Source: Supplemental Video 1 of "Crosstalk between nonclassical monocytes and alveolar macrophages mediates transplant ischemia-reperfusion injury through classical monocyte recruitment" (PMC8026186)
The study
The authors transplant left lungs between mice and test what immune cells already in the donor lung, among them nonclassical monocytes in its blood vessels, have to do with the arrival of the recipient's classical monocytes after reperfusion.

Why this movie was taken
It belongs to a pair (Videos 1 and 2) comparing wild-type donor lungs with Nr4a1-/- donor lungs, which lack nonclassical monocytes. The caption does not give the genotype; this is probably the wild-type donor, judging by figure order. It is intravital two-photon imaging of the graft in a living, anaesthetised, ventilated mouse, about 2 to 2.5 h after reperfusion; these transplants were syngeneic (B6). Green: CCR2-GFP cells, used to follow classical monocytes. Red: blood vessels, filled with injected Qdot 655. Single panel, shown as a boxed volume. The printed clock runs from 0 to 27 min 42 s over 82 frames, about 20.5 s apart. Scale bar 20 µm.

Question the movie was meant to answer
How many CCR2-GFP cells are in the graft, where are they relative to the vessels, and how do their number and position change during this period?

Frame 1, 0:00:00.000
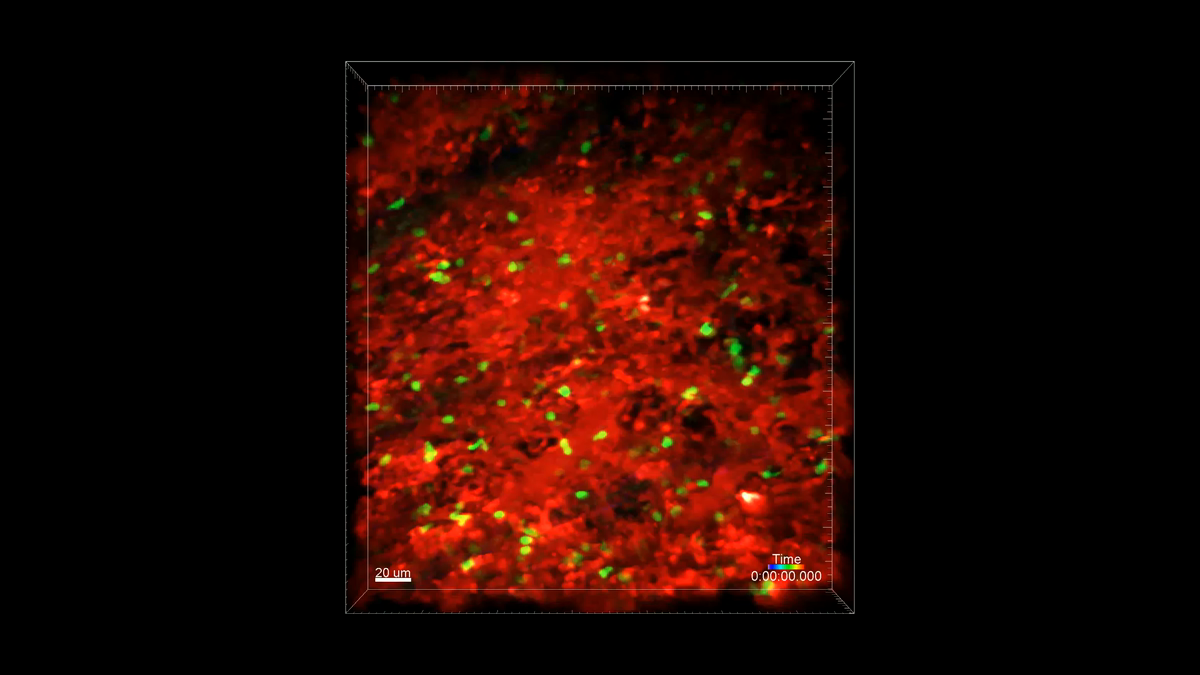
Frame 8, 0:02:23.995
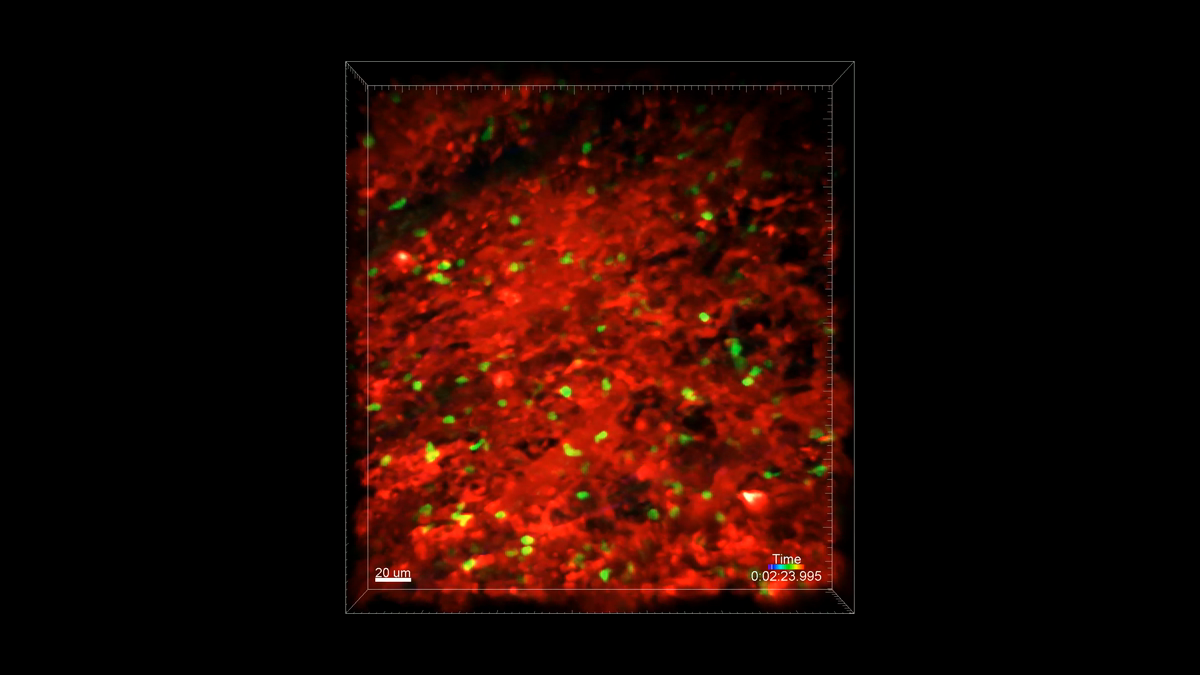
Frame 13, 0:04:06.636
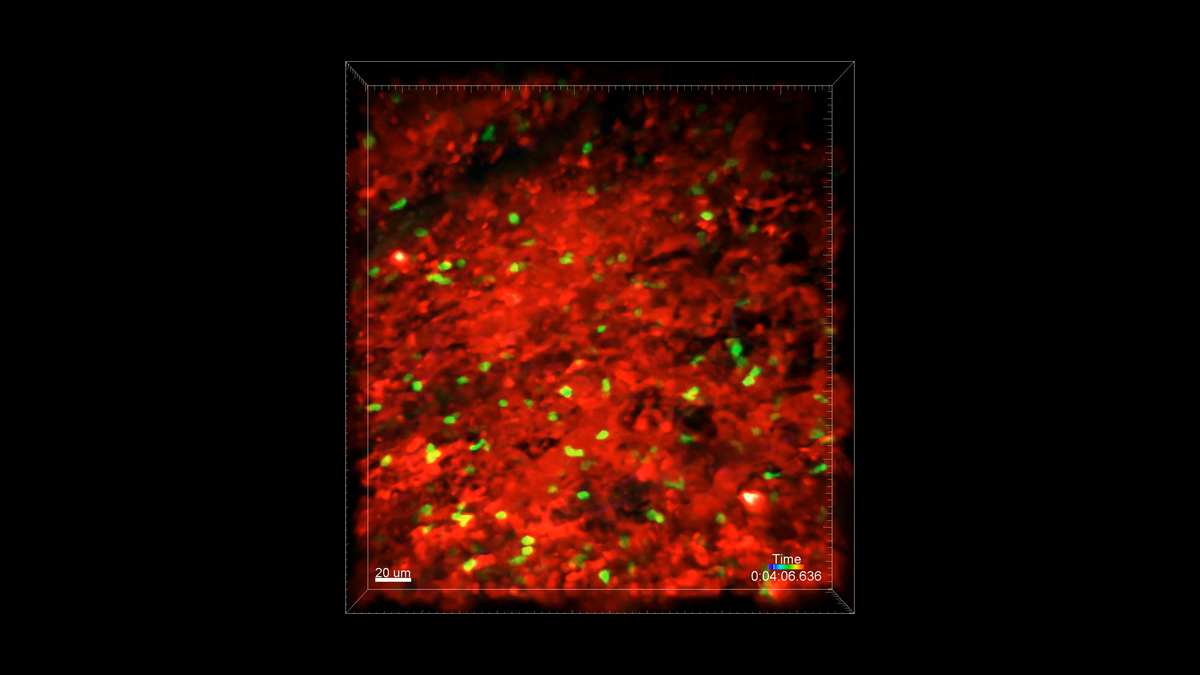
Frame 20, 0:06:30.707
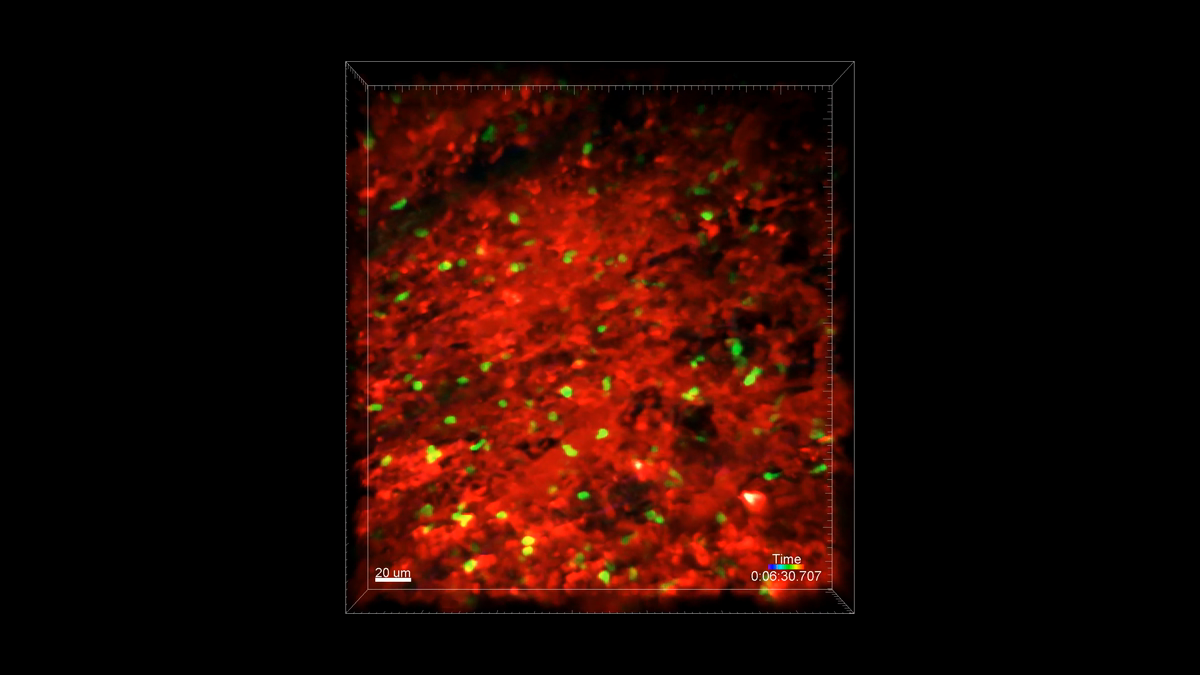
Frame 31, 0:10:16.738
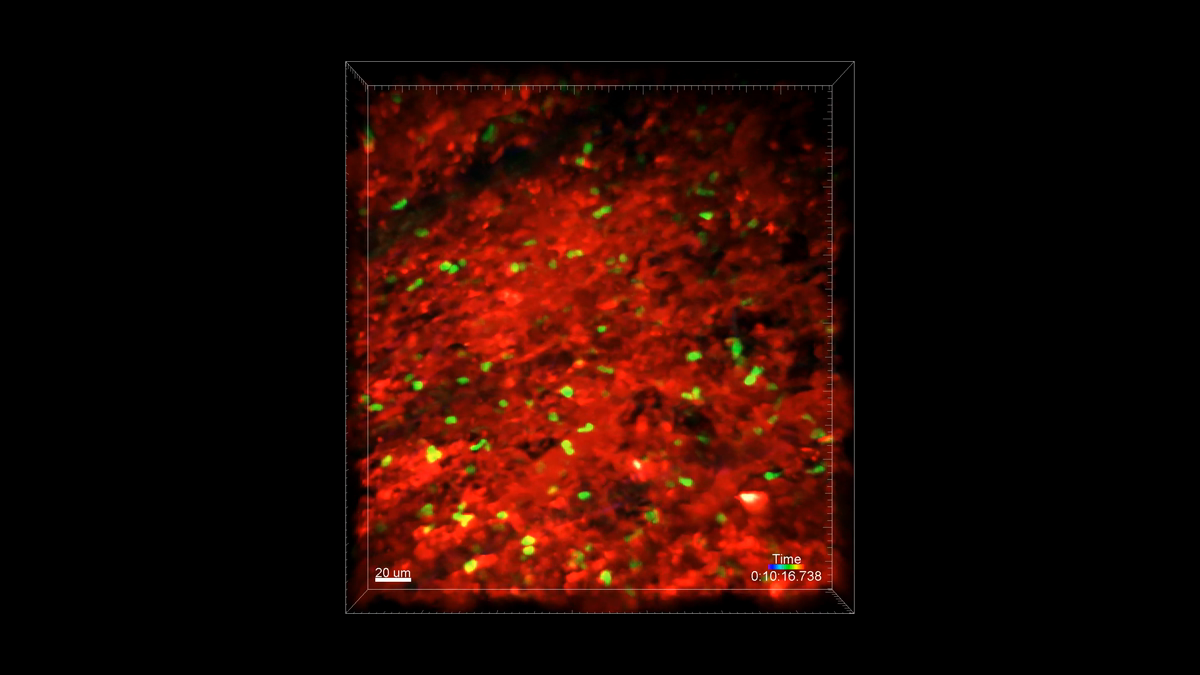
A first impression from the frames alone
A dye-free pocket holds one CCR2-GFP cell for about 19 min, stays dark when the cell leaves, and is then reoccupied at nearly the same spot. Seen: a broad GFP cell with a dim second lobe, showing little Qdot overlap, sits here from 0:00 to 18:49. It has gone by 19:10. At 19:30-21:54 the vacated place looks mostly dark rather than dye-filled. By 22:55 a GFP cell lies within a few micrometres of the old site and stays there or close by to the end. Inference: if the pocket were a perfused lumen blocked by the cell, emptying it should let dye in. Dark emptying instead suggests an extravascular niche, an airspace edge or a capillary segment without plasma flow. Reuse suggests a preferred site. This is the best candidate in the movie for a monocyte outside perfused blood, but the quick departure argues against deep tissue residence, and projection could mislead. The notes mention the return but not what the empty pocket shows.

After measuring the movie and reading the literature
Vacated monocyte spot mostly regains vessel dye
In one spot of a transplanted mouse lung a green monocyte left and another green cell later sat almost in the same place, but most of the vacated spot regained vessel dye while only its right-hand margin stayed dark, so the movie does not show a pocket outside the blood.

The tests that would place this cell inside or outside a vessel (z-stack, endothelial and airspace labels) cannot be run on a rendered movie. What can be tested is whether the place stayed dark when the cell left. For most of it, it did not.

One pocket was examined. A bright CCR2-GFP cell sits there from frame 1 to 56 and is gone at 57; a dimmer GFP cell rests almost at the same spot from 68 to 82. Neither change falls on a shift of the image. These parts of the observation are right.

Vessel dye in the old cell's footprint was 0.54 of its surroundings just before departure, 0.69 in the first four empty frames, 0.96 in frames 61-67, and 0.60 when a cell was back. Four other ways of drawing the footprint gave the same. The darkness in the stills belongs mainly to a sliver to the right and the gap above.

Some results go the other way. Moved 4 px right, the footprint reaches only 0.69, and 8 px right it stays at 0.37; the part used only by the new cell reached 0.49. In the first five empty frames the site was second darkest of 26 vacated sites, at 0.76. It was relatively dark at first, with a margin that stayed so, but not dye-free; no vacated site was below 0.7 (0 of 26 here, 0 of 15 in Video 2 at this setting).

Nor does the dye rise show a blocked capillary opening. Red is higher without the cell at 47 of 53 departures and 39 of 43 arrivals here, and 18 of 19 and 22 of 23 in Video 2. Real dye exclusion and green hiding red look alike. Red also rose while the cell was present.

The leaver may be an elongated cell appearing 16 um away at frame 57, matched in brightness; chance would supply one this near in about 1 frame in 100. But the implied speed is several times that listed for patrolling monocytes. The newcomer probably came from a faint blob below. Both are inferences.

Reuse is weakly above nearby empty spots (7 of 27 against 0.12), not above spots visited earlier (0.18), and in Video 2 (4 of 15 against 0.10) it disappears under some rules. Videos 3 and 4 were not measured.

The paper plots extravasated CCR2-GFP cells as a population (Figure 2C); its supplementary figures add no such event. Reuse of sites is known for neutrophils leaving venules. What remains is an ordinary resting cell beside a gap, compartment unknown.

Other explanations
The first three overlap with the best explanation, so the figures do not add to 100%.
1. Extravascular niche or airspace edge: about 20%. For: low red during occupancy (0.2-0.5), pure green cell, right margin and sliver dark when empty, second darkest of 26 vacated sites in the first five frames. Against: most of the footprint regains dye, the refuting result the first reader named. Needed and not available: the z-stack, endothelial and airspace labels.
2. Capillary filled by the cell and refilled by dye when it left: about 25%. For: dye up on leaving, down on return. Against: dye rose before departure, fluctuates 0.58-1.17 while empty, and the same sign is seen at nearly every departure, so green hiding red in the rendered volume would do it.
3. Tissue shift or dye at another depth: about 30% as a contributor. For: red rose under the cell over frames 15-56. Against: abrupt fall at frame 68; registration steady.
4. Specially attractive site: about 10%. Strict rule 7 of 27 against 0.12 for nearby empty spots (p 0.036), but not against spots visited earlier (0.18, p 0.20). Over nine rule settings reuse exceeded the local null in 9 here but clearly in only 7 in Video 2, with 1 of 10 (null 0.09) and 0 of 8 (null 0.06) in the others.

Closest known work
PMC6456621 (opened, passages), nearest: neutrophil extravasation hotspots in cremaster venules, at least three cells using one site, and cells lingering over 20 min under the endothelium. Same: repeated use of a site, long stay. Different: neutrophils, venules, wall crossing shown; here one return, monocytes, lung, compartment unknown.
PMC8485030 (opened, passages): crawling, including confined crawling, of patrolling monocytes, with lung speeds. Same: monocytes resting and moving in microvessels. Different: CCR2-negative nonclassical cells; no vacated-site dye test in the passages read.
PMC8026186 (source, opened): same movie, population counts only.
PMC5742122, PMC10940088: search openings only, not opened.
Left as new: only the vacated-site dye measurement, which shows an ordinary result. Searches returned no opening describing it.

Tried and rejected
Stage drift or splice at departure: no jump at frame 57; display brightness steps fall at sampled frames 10-13, 64-67 and 76-79. Loose reuse rule, 17 of 29 against 0.14: counted shape wobble and some white red-bright spots; replaced by the strict rule, then varied. First profiling script failed, rerun as a check. The p values assume independent events, use rounded nulls and are not corrected for the several rules tried. Not runnable: voxel-level dye, 3D tracking, compartment labels. Not run: registration of Videos 3 and 4.

